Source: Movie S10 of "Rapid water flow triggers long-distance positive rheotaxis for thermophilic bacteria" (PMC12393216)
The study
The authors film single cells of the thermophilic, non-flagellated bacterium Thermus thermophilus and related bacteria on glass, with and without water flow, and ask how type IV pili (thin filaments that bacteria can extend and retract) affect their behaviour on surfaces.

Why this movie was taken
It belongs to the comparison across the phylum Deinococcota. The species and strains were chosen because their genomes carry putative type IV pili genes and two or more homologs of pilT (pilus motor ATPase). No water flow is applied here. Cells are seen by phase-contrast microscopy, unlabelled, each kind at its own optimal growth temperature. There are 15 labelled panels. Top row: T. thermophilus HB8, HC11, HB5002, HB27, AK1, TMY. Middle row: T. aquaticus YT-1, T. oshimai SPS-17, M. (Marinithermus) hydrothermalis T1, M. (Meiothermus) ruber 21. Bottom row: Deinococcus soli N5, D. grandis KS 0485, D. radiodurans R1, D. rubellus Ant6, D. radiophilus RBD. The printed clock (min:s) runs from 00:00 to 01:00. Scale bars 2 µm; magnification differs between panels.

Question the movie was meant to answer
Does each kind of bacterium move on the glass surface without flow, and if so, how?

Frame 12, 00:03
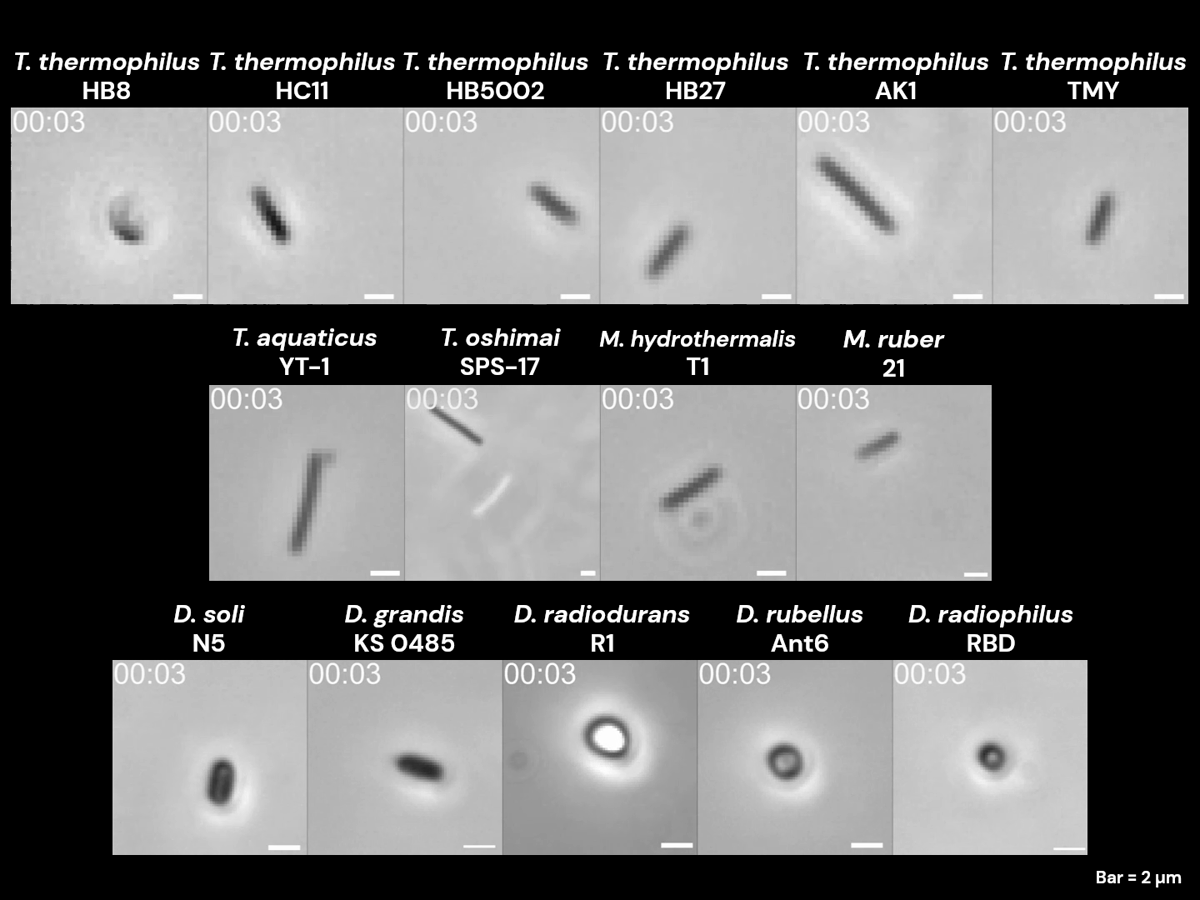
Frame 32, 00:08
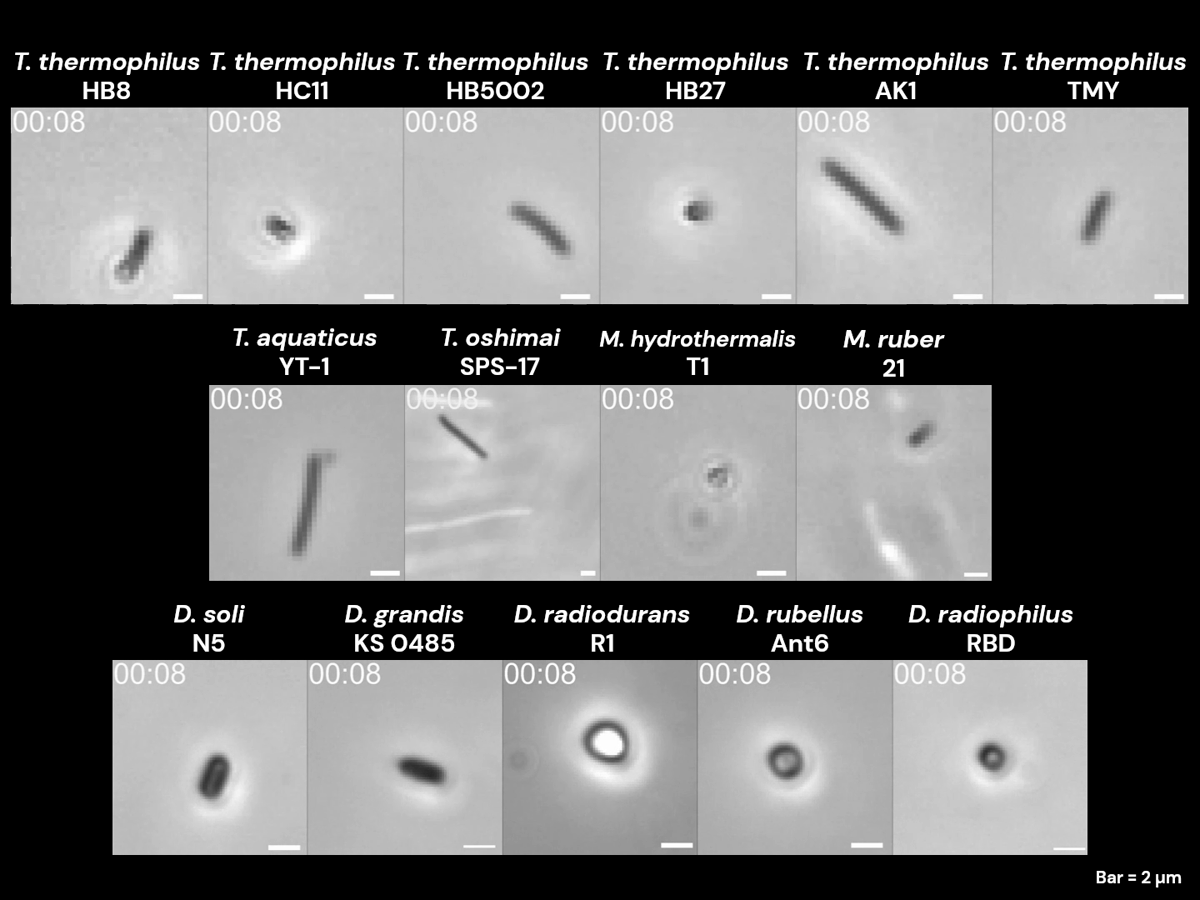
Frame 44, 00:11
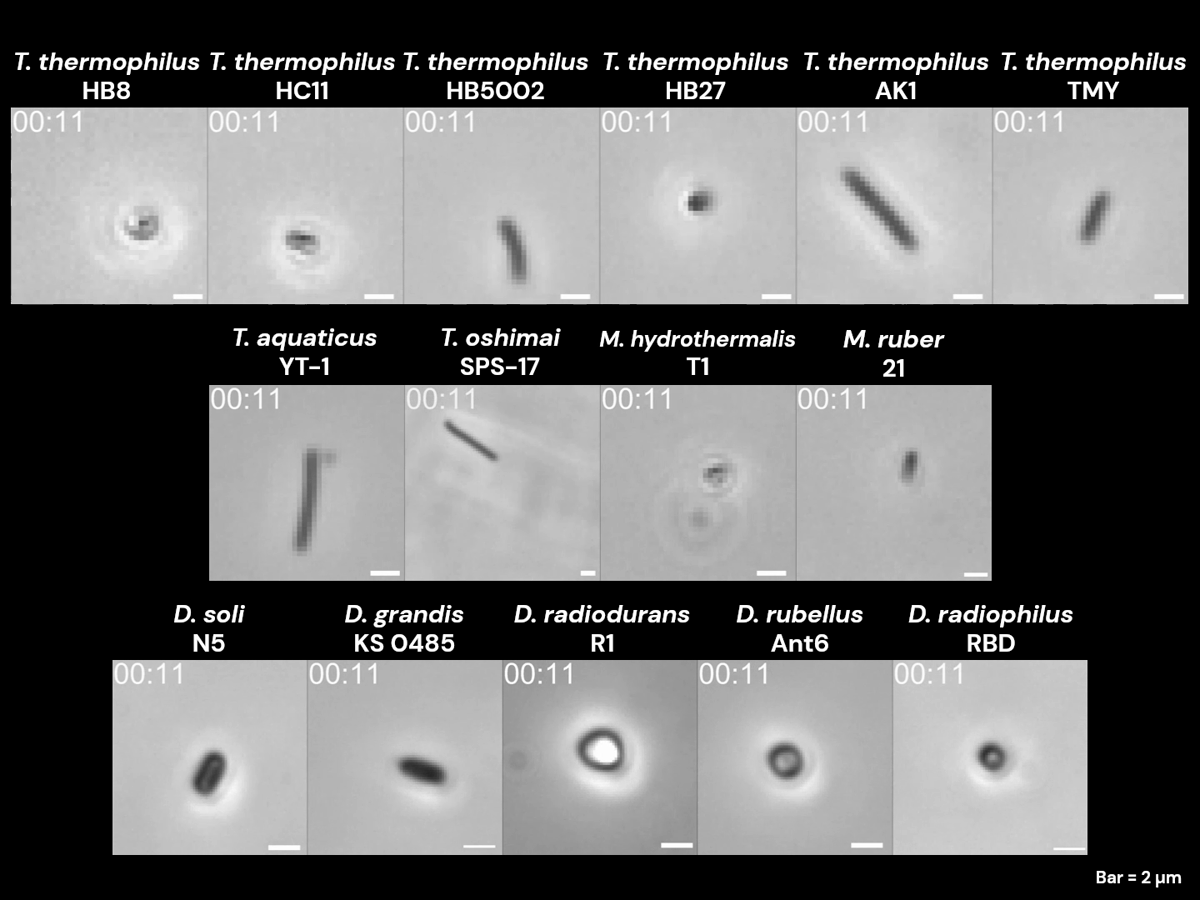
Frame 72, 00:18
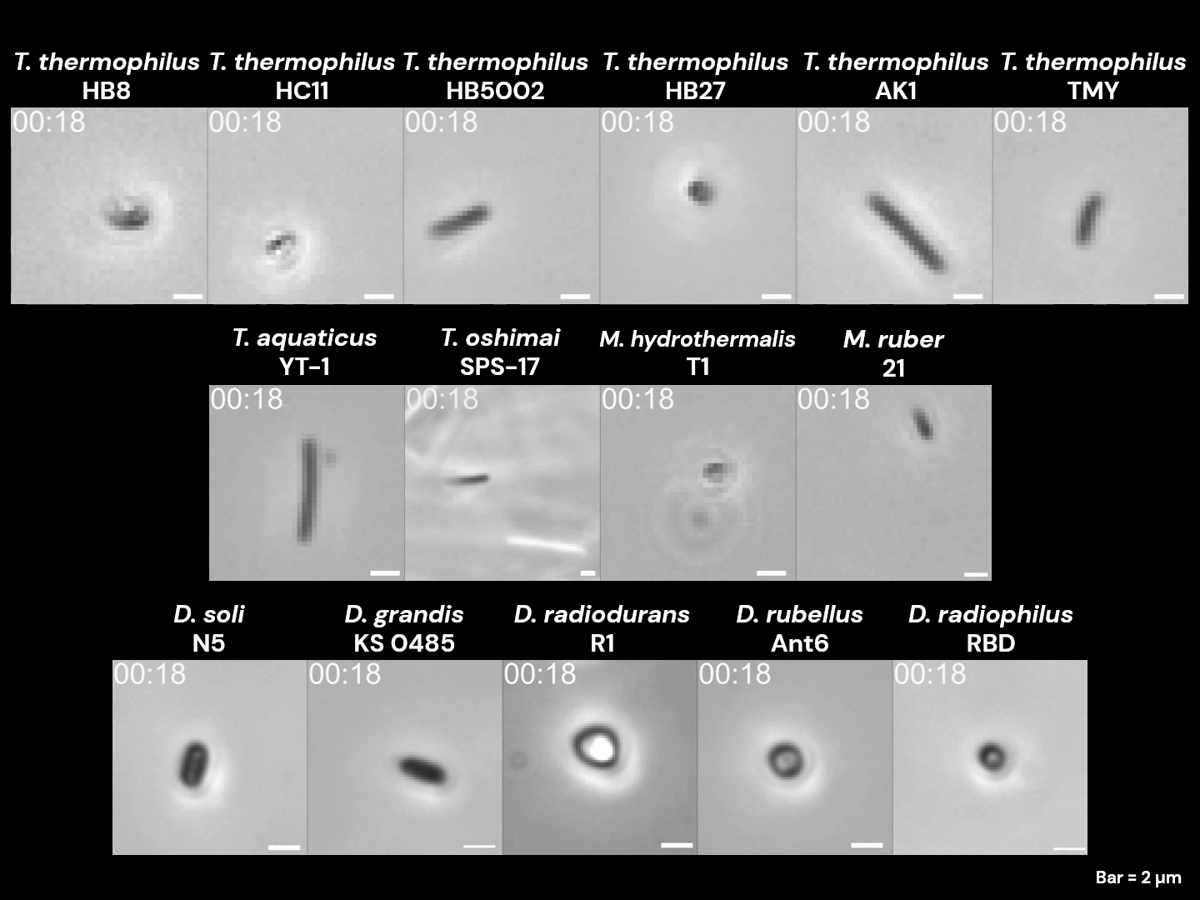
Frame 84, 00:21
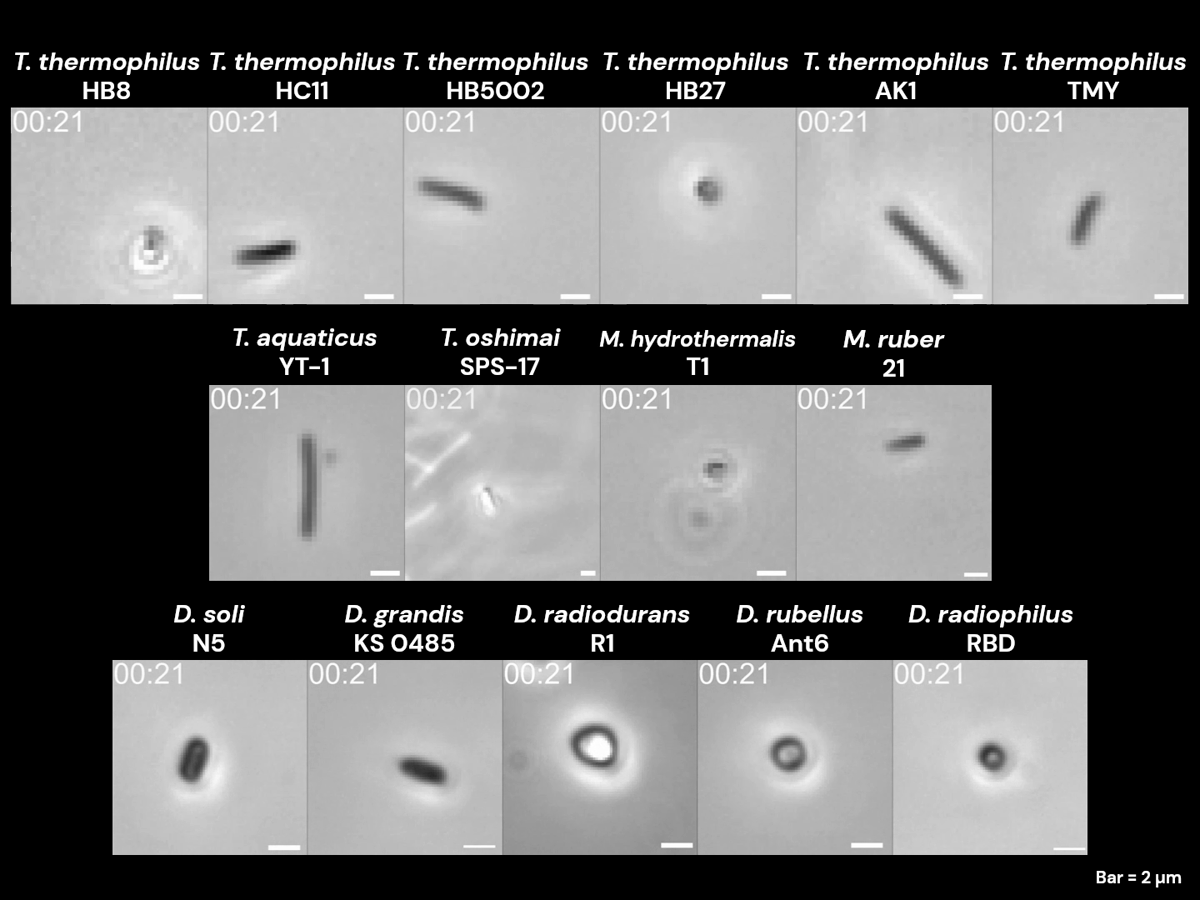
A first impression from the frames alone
Reversible standing on one pole recurs across three genera, but not in every rod. Frames: rods of Thermus, Meiothermus and Marinithermus all shorten to a compact end-on or steep image close to one end of the lying rod, and later lie down again. HB8, HB27, Marinithermus and M. ruber do so most clearly. AK1, TMY and T. aquaticus never stand in this minute. Established: standing in T. thermophilus has been linked to biased polar pilus activity. Inference: standing may be an old shared behaviour of the Thermaceae, or a simple consequence of having pili at poles. The flat cells may be too long, may be attached at both poles, or may lack the bias.

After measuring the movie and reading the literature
Hot-spring rods stand on one end
In a one-minute film with one cell per strain, 7 of 10 rods of heat-loving bacteria tip up steeply or stand on one end while 3 stay flat; the source paper already plots this same split and shows that in one strain standing needs type IV pili.

What cannot be tested comes first: no strain other than HB8 has a pilus mutant in this paper, and no film shows dead cells. The cause of standing outside HB8, and any shared ancestry, are therefore inference.

A rod in phase contrast looks long when it lies on the glass and shrinks to a dot when it stands, so projected length reports tilt. I measured one cell per panel in the 61 distinct images. Seven of ten rods (HB8, HC11, HB5002, HB27, T. oshimai, Marinithermus, M. ruber) fall below half their full length. Three of ten (AK1, TMY, T. aquaticus) never fall below 0.90 of it.

"Reversible standing" is too broad. Only 3 of 7 clearly stand and lie down again: HB8 and M. ruber many times, Marinithermus once. T. oshimai and HB5002 mostly dip, with counts that depend on threshold; HC11 settles flat; HB27 rises and does not return. Standing at one end of the former rod is clean only in Marinithermus, where a steady debris ring argues against a focus change.

Other movies support the split with modest numbers. In S11, under flow, 11 of 21 tracks of the standing strains drop below 0.7 of full length against 0 of 15 in the flat strains; at the stricter 0.5 it is only 4 of 21 against 0 of 15. In S5 without flow, WT HB8 does so at 0.5 in 4 of 8 tracks against 3 of 19 in the pilT mutants.

Cell length does not explain which strains stay flat: TMY is short (3.9 um) and flat, T. oshimai (9.4 um) tilts. Within HB8, however, the longest tracked S5 cells stayed flat, so length may still matter there.

For HB8 the pilus cause is well supported: cells without the major pilin lie flat, n = 60, while pilT mutants can stand, and pili sit at the attached pole. Passive tilting of a tethered cell remains open for the rest.

The paper already holds this result. Fig. 5D plots the vertical proportion for the same strains with the same division; the S11 layout names it; the Fig. S13 legend covers no-flow flapping in three genera when its HB8 comparison is included; Fig. 4G models angles from flat to upright. Alternation between standing and crawling is known in Pseudomonas, and standing in Myxococcus. Only the timing of single-cell switching, strain by strain, is left, and one cell per strain cannot settle it. The finding is real in part and already in the source paper.

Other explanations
1. Flat cells are simply too long: about 0.1. For: AK1 and T. aquaticus are about 7.1 um. Against: TMY lies at 3.9 um and never tilts in S10; in S11 0 of 6 TMY tracks (3.2-6.7 um) fall below 0.7. T. oshimai at 9.4 um tilts. Within HB8, however, long cells do stay flat in S5 (WT tracks of 9.1 and 14.1 um, ratio 0.96-0.97; one of 6.7 um 0.87, another 6.7 um 0.33), so length may matter within a strain. 
2. Flat cells hold on at both poles or along the side, or lack one-pole bias: about 0.6 as a mix, not separable; no pilus images of these strains were found. Fig. 5B gives TMY and T. aquaticus low diffusion, but AK1 is comparable to HB5002 and HB27, so low motility alone does not explain it. 
3. Passive thermal tilting of a cell tethered by one end: for HB8 about 0.1 as the whole cause, since delta-pilA lies flat; about 0.3 for the others, where nothing excludes it. 
4. Focus change or swapped cell: below 0.05 in Marinithermus. For M. ruber at 51-53 s the image moves about 3.5 um, nearly along its own axis (0.1-0.2 um off), so identity is likely, not proven. Focus was not tested in the other panels. 
5. Showcase cells: probable; the time fractions are not population values.

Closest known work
Nearest: PMC12393216 (source, opened): same strains, same vertical/horizontal split, same pilus explanation. Left as new: only the stand/lie-down timing of single cells in still water, from one cell per strain. 
PMC12024867 (review, passages opened): T. thermophilus cells attached by one pole, flapping at random without flow, explained by biased pili; no passage found on standing in other genera. 
PMC5515259 (passages opened): P. aeruginosa attached at one pole switches within 0.1 s frames between tilted crawling and upright walking by type IV pili; different phylum. 
PMC4731782 (passages opened): Myxococcus xanthus stands by its pili, and the standing fraction depends on exopolysaccharide, which supports stickiness as a factor. 
PMC6581867 (abstract only): Caulobacter Tad pili reorient cells upright, walking-like movement. 
Gibiansky et al. 2010 seen only as a citation.

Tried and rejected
Length as the cause of the strain split (TMY), though length within HB8 stays open. Focus drift in Marinithermus. Repeated frames (61 distinct images used). Threshold choice: zeros for the flat strains hold, HB5002 and T. oshimai counts do not. Pole pivoting in all standing panels: clean in Marinithermus only. S11 at the strict 0.5 threshold: 4 of 21 against 0 of 15, weak. Percentages from Fig. 5D rings: figure too coarse. Supplement figure panels: not displayable. Not possible: heat-killed cells, pilus mutants outside HB8.

